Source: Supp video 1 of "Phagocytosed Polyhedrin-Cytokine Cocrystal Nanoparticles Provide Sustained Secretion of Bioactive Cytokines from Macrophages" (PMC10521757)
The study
The authors work with PODS, cube-shaped protein cocrystals (about 200 nm to 5 µm, most 0.5-2 µm) built from polyhedrin and carrying a cargo protein. They give them to phagocytic cells and test how the cells handle the crystals and behave afterwards.

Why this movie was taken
It belongs to the first tests on primary cells. Bone marrow-derived monocytes/macrophages (BMDMs) from C57BL/6 mouse tibias were cultured for 5 days, then given PODS containing the cytokine GM-CSF at an average of 5 crystals per cell. Transmitted-light, single-panel, greyscale view from a live cell imaging system; no fluorescent marker. Crystals are described as transparent cubes, distinct from cells in shape. The cells were monitored for 24 h; this clip of 52 s covers about 4 h 20 min, so about 1 min per distinct frame. Which part of the 24 h is shown is not stated. No clock or scale bar is visible in the frames supplied; magnification is not stated for the movie.

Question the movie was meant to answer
How do the cells move and change shape after being given the crystals, and where are the crystals relative to the cells?

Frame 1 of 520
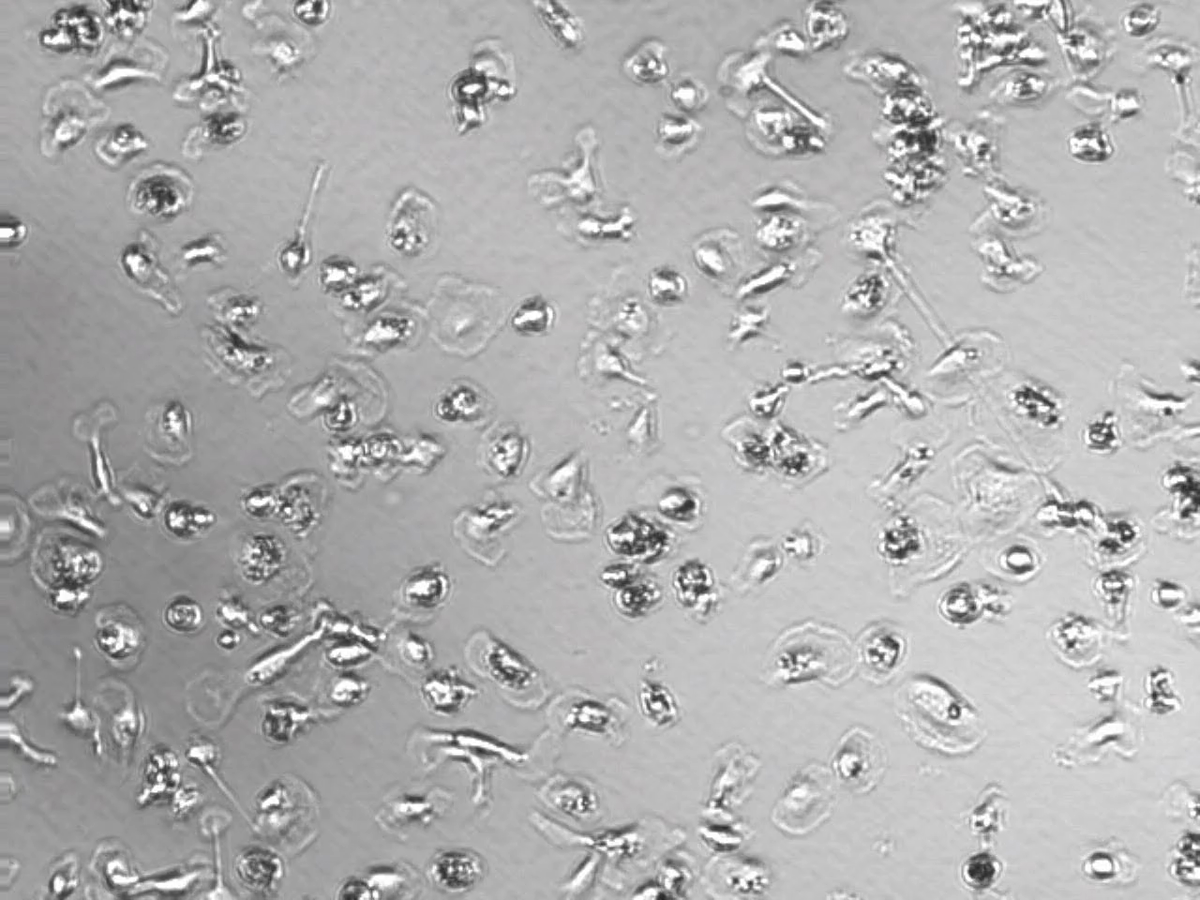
Bone marrow-derived monocytes and macrophages sit here on a culture surface as professional phagocytes. Such cells typically crawl by polymerising actin into thin, flat lamellipodia while myosin contraction pulls in the rear, and they use related actin machinery to wrap membrane around particles. Here the particles are protein crystals carrying GM-CSF. In phagocytes generally, engulfed cargo passes to acidic, protease-rich phagolysosomes; whether active cytokine escapes from there to reach surface receptors is not something this view can show. The movie instead asks how crystal-fed cells move and change shape, and where the crystals lie.

The population is already attached and very heterogeneous. Many cells have spread a pale, thin lamella around a thicker cell body, some are polarised into spindles, and several have long straight processes, either retraction tails or protrusions; one runs under a spread cell toward granular cells several cell lengths away. Others are round and bright-edged, so weakly spread, freshly detached or possibly dying. Cells also gather in clumps.

Many cell bodies are coarsely granular, while the open substrate holds scattered, very small groups of dot-like particles, each much smaller than a cell body. Granular cells would fit crystals already bound or engulfed, and the small groups could be crystals still free, but vacuoles, organelles and debris look similar, and individual cubes, mostly 0.5-2 µm, cannot be identified confidently here. A single frame cannot show motility.

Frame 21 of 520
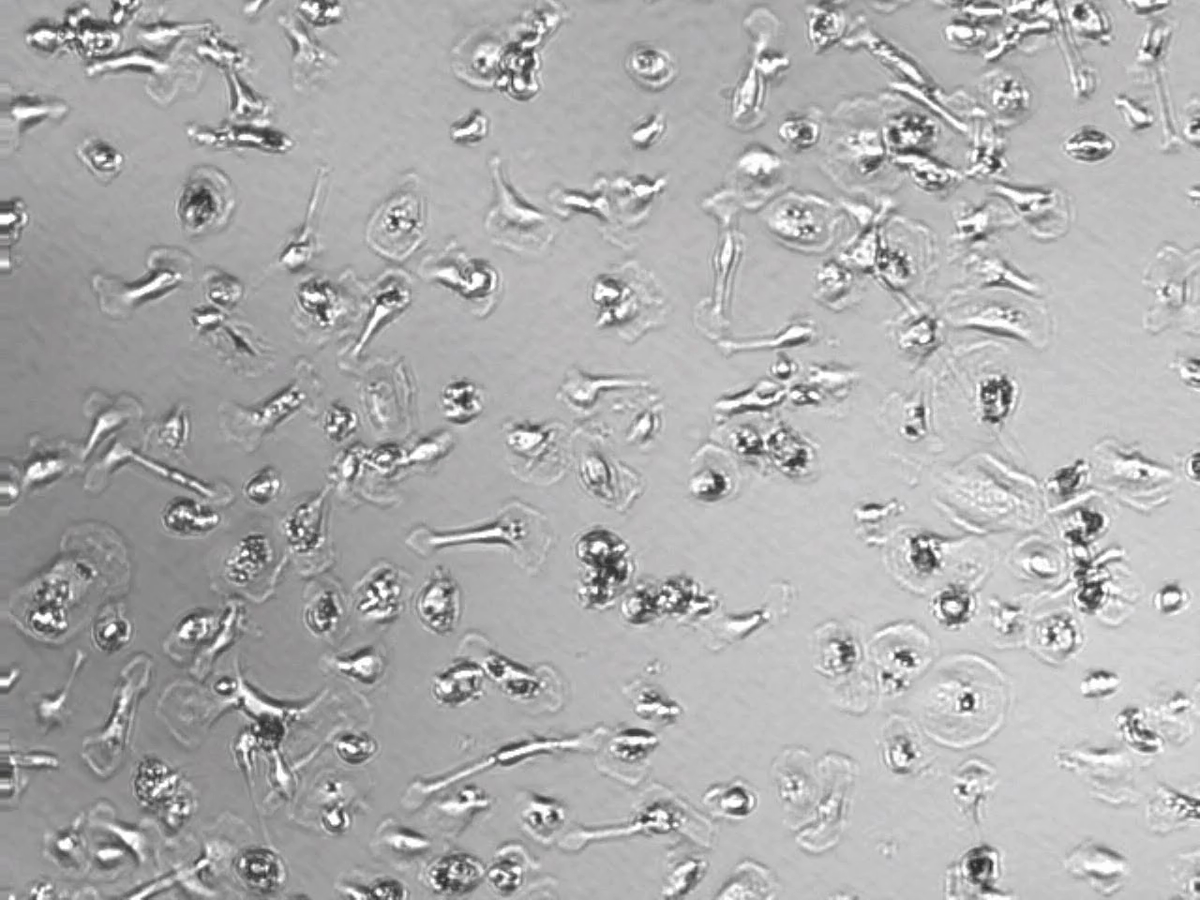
The cells are migrating actively, repeatedly remodelling adhesion and actin over roughly 10 minutes. Near the centre, a compact cell polarises into a dumbbell with a broad fan at one end and a narrow, still-attached tail at the other, as expected when protrusion outpaces rear release. Another cell goes from oval to a nearly symmetrical disc, probably pushing lamella out all round without choosing a front. One bright, round cell beside a clump gains a thin skirt, so at least some round cells are viable and spreading rather than dying.

The column of granular cells loosens as its members move apart, so those contacts are reversible, although a central cluster persists. On the right, a very long straight strand from an upper cell stays in place, reaching granular cells several cell lengths away. A spread cell slides off it, and two granular cells step onto it from the side, so neighbours cross this process freely without evidently following or breaking it.

Coarse granules stay grouped within moving cell bodies rather than being left on the substrate, which strengthens the case for cell-associated cargo. Whether they are PODS, and inside or surface-bound, remains unresolved.

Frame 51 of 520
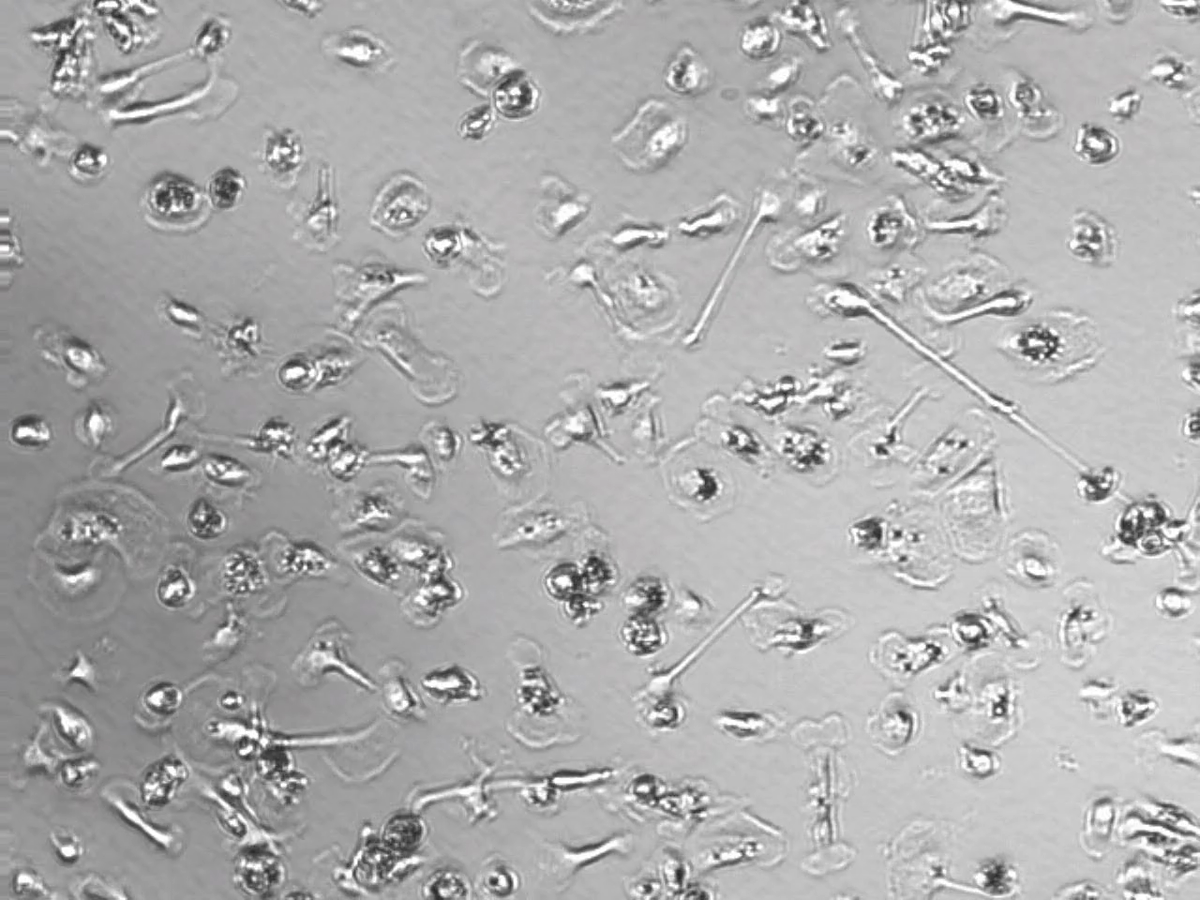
Over these roughly 15 minutes the cells keep cycling between spreading, polarising and retracting, and one reinforces its very long tether. The strand already stretched from the upper cluster across several cell lengths; it now seems to end at a granular cell, and from about 8 minutes in its near part thickens, leaving a step partway along. Cytoplasm or membrane may have moved into it. Whether it is a stretched cell, a retraction fibre or a true bridge is unclear, and no cargo transfer is visible. A round cell sitting on this strand leaves sideways, again crossing it rather than using it as a track.

The dumbbell cell near the centre apparently frees its tail, shortens and joins the cluster, so rear release can follow within minutes. The broad disc-like cell contracts to one side, losing its symmetry.

Several cells spread clear lamellae around dark, coarse granules that stay over the cell body and travel with it. Ingested crystals would behave this way, but firmly attached crystals or vacuoles could too.

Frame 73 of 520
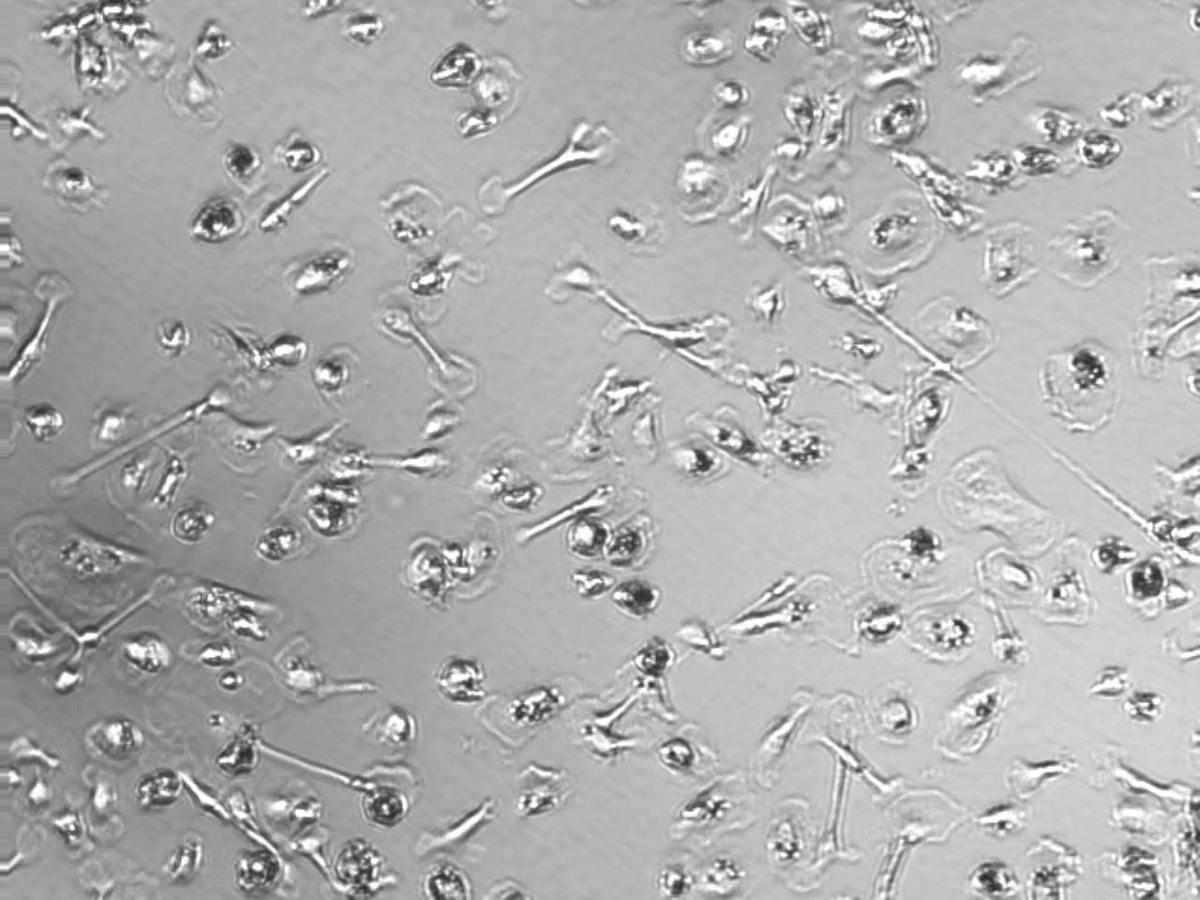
The cells keep polarising, pulling in processes and spreading again over about 11 minutes, but the long tether outlasts most of these cycles. Its thick portion shortens back toward the upper cell while the thin remainder stays straight and continuous, so it probably thins under tension as cytoplasm withdraws. A granular cell comes onto the strand midway, sits there briefly, then moves off and spreads a lamella without visibly breaking it. The small granular cell I took as its far end also leaves, and the strand continues into the cluster beyond; that cell was only alongside or on top of it.

One heavily granular macrophage swings its ruffled lamella to a new side while its dark granules stay bunched over the body, so protrusion reorients without scattering this material. Internalised crystals near the nucleus would fit, but surface cargo or vacuoles remain possible. A nearby pale cell with few dark granules also spreads broadly, suggesting uneven loading and that spreading does not require a conspicuous load.

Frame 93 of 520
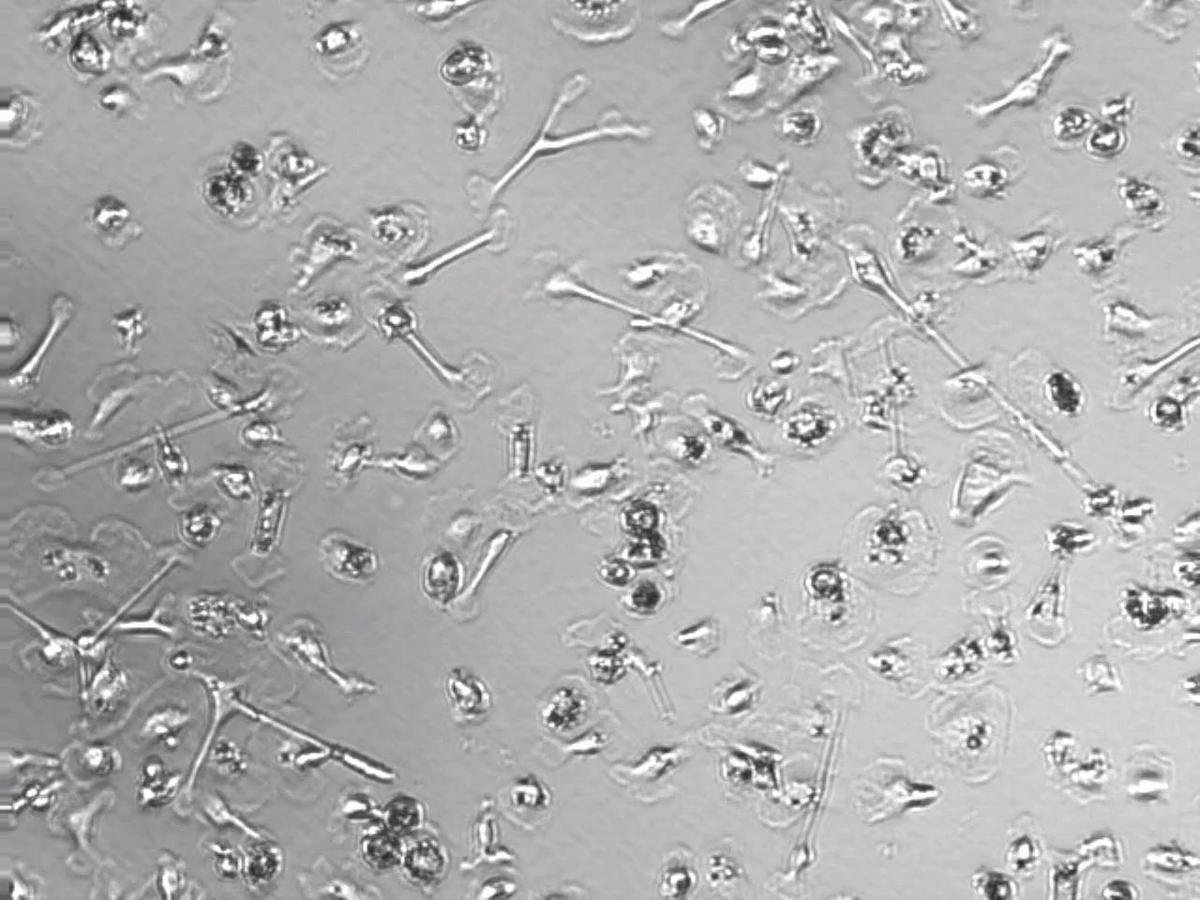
The cells cycle quickly between protrusion and contraction over about 10 minutes, and two heavily granular macrophages go opposite ways. One builds a lamella all round its dark granules, which end up central; another withdraws its lamella and becomes a compact, dark oval. The broad pale cell rounds out, then collapses into a small, ridged triangle. Shape therefore seems to follow local actin protrusion and myosin contraction more than the amount of visible granular material, although that material still cannot be identified as PODS.

A spindle cell splits one end into two diverging arms, each with its own small tip, so competing fronts probably pull on one body.

On the long tether, the thick part advances toward the far end while the strand shortens and granular cells at its tip shift inward. This suggests a contractile cell process refilling with cytoplasm, so my earlier picture of simple withdrawal and thinning no longer holds. The dark granules stay with their cell bodies, and no transfer between cells is evident.

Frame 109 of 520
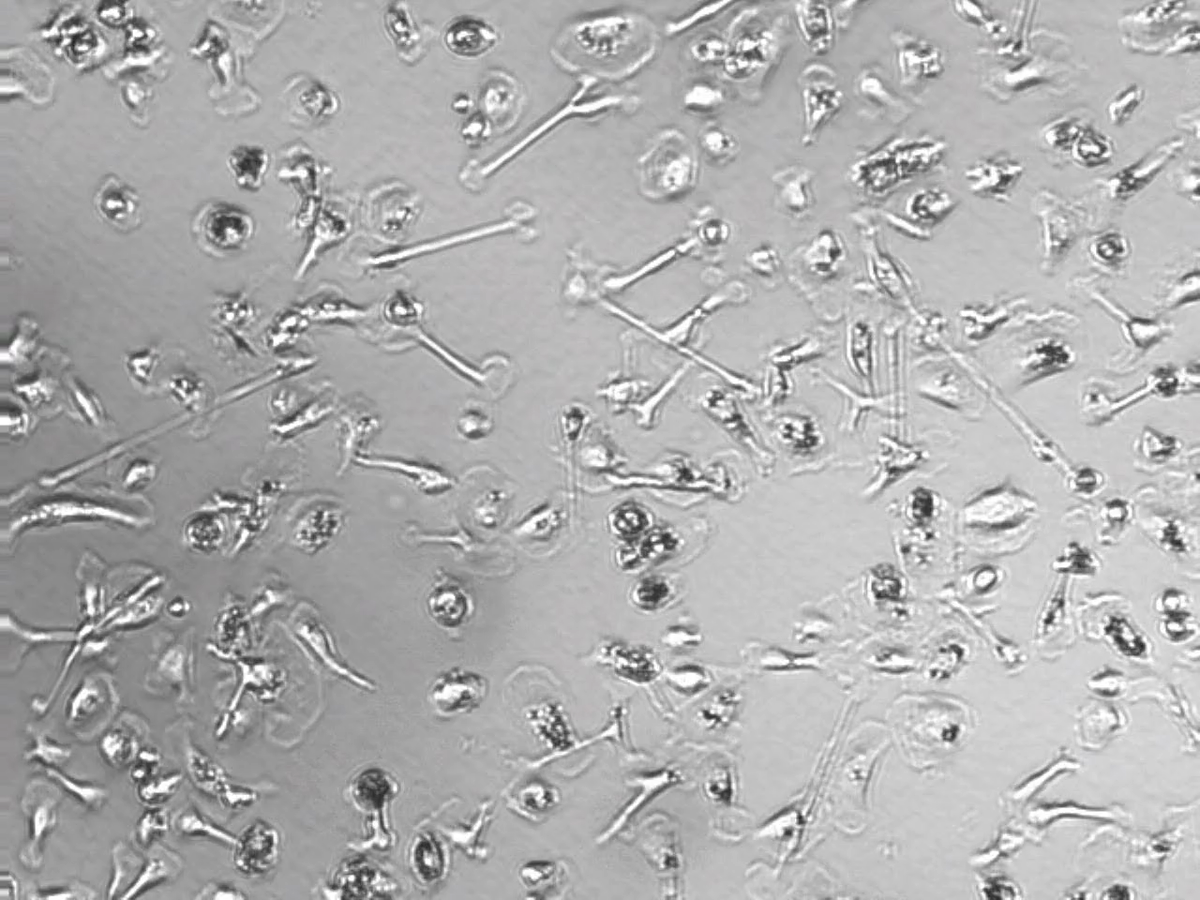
The cells are running through whole protrusion-contraction cycles in about 8 minutes. The pale cell that had collapsed into a ridged triangle spreads into a broad, ruffled lamella, then draws back into a compact lens. That round trip suggests its collapse was reversible contractility, not injury.

Some processes are lost even faster: a branched cell in the lower-left group pulls in most of its longest arm within a minute or two, probably through myosin contraction after its tip adhesion failed. The forked cell keeps both tips, but its arms shorten and its stem lengthens, so neither front has won. The long tether changes little; one of the paired granular cells at its far end moves away while the other stays, so the shortening I described has slowed.

One heavily granular cell holds dark grains in its stalk as well as its body, so this material is not always gathered in the body. If these are PODS, they could be inside that process or stuck to it. Two dark round cells also separate, each keeping its grains.

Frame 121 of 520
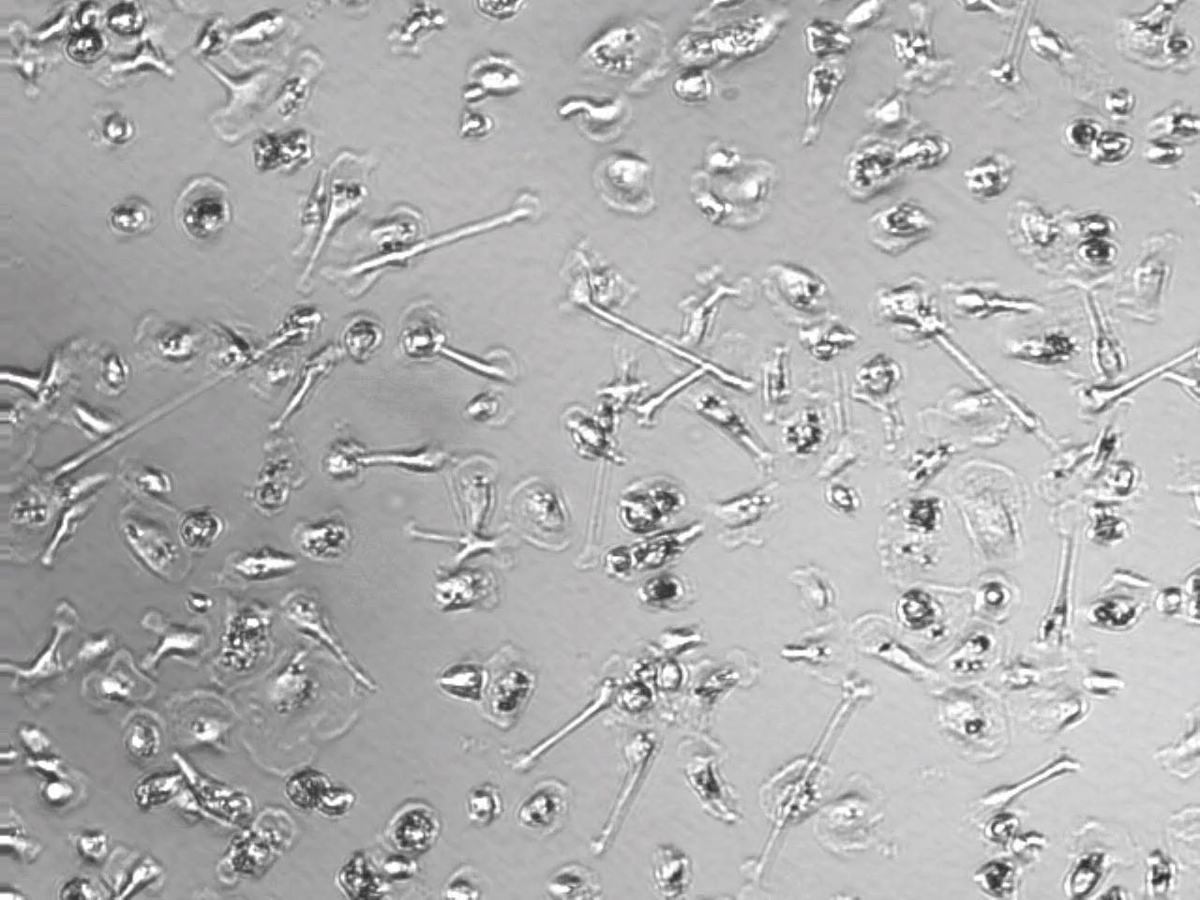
Adhesion release is setting the pace over these 6 minutes: processes hold for minutes, then collapse quickly. The forked cell first loses its fork, stays stretched, then its far tip lets go and the cell recoils within a minute or two into a short, bent body, probably by stored tension and myosin pull. Near the tether, a granular cell's long process thickens as it shortens and disappears in about 3 minutes, as expected when its contents are drawn home.

The spindle-shaped body at the tether's upper end pulls in its rear and rounds up at the strand's head, while the strand stays taut; this supports a contractile cell process. The pale cell spreads again within about 3 minutes and this time stays flat.

Dark grains still travel with cells. One apparent granular stalk near the tether's far end now separates into two cells, weakening my evidence for grains shared between body and stalk. Whether they are PODS remains unresolved.

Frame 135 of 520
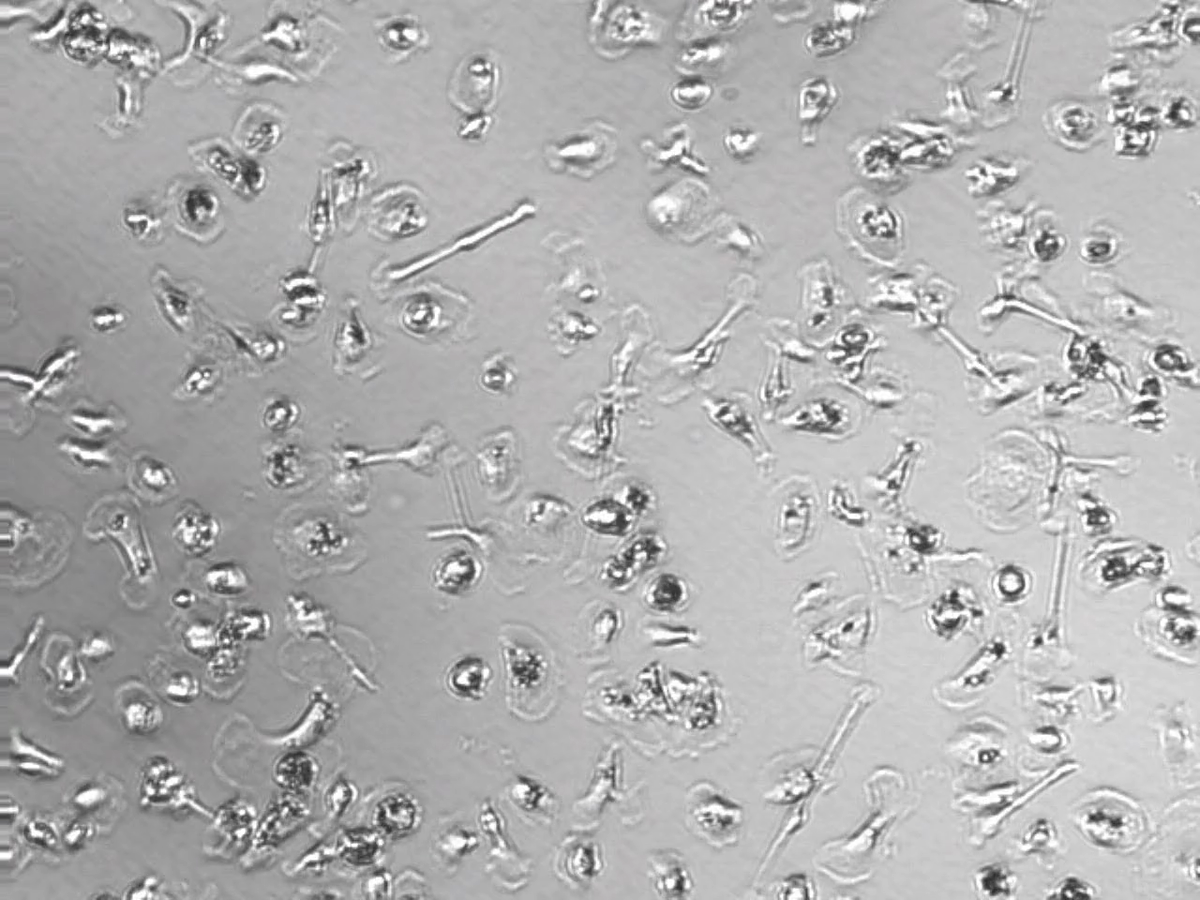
Adhesion failure now undoes several long processes almost together, including part of the tether. Within the first two to three minutes a strand near the centre collapses and the lower central cluster pulls in its long arm. The tether's thin distal part is lost between about 2 and 4 minutes, leaving its thick part at roughly 40% of the former length, still attached to the upper cell. That fits stored tension and myosin pull in a contractile process better than a stable intercellular bridge. The remnant then holds its length beside a small lamella at its tip, so retraction can stop, perhaps by re-anchoring. A second long process crossing to its right shortens to a stub over the next few minutes, while a nearby upright process with a fan-shaped foot stays taut.

The broad pale cell on the right contracts to a ridged body, then re-spreads into a flat disc within about 7 minutes.

Granular cells of the lower cluster end inside what looks like one shared thin skirt. Overlapping lamellae are likelier than fusion, which this view cannot show. Dark grains stay over the cell bodies, still unproven as PODS.

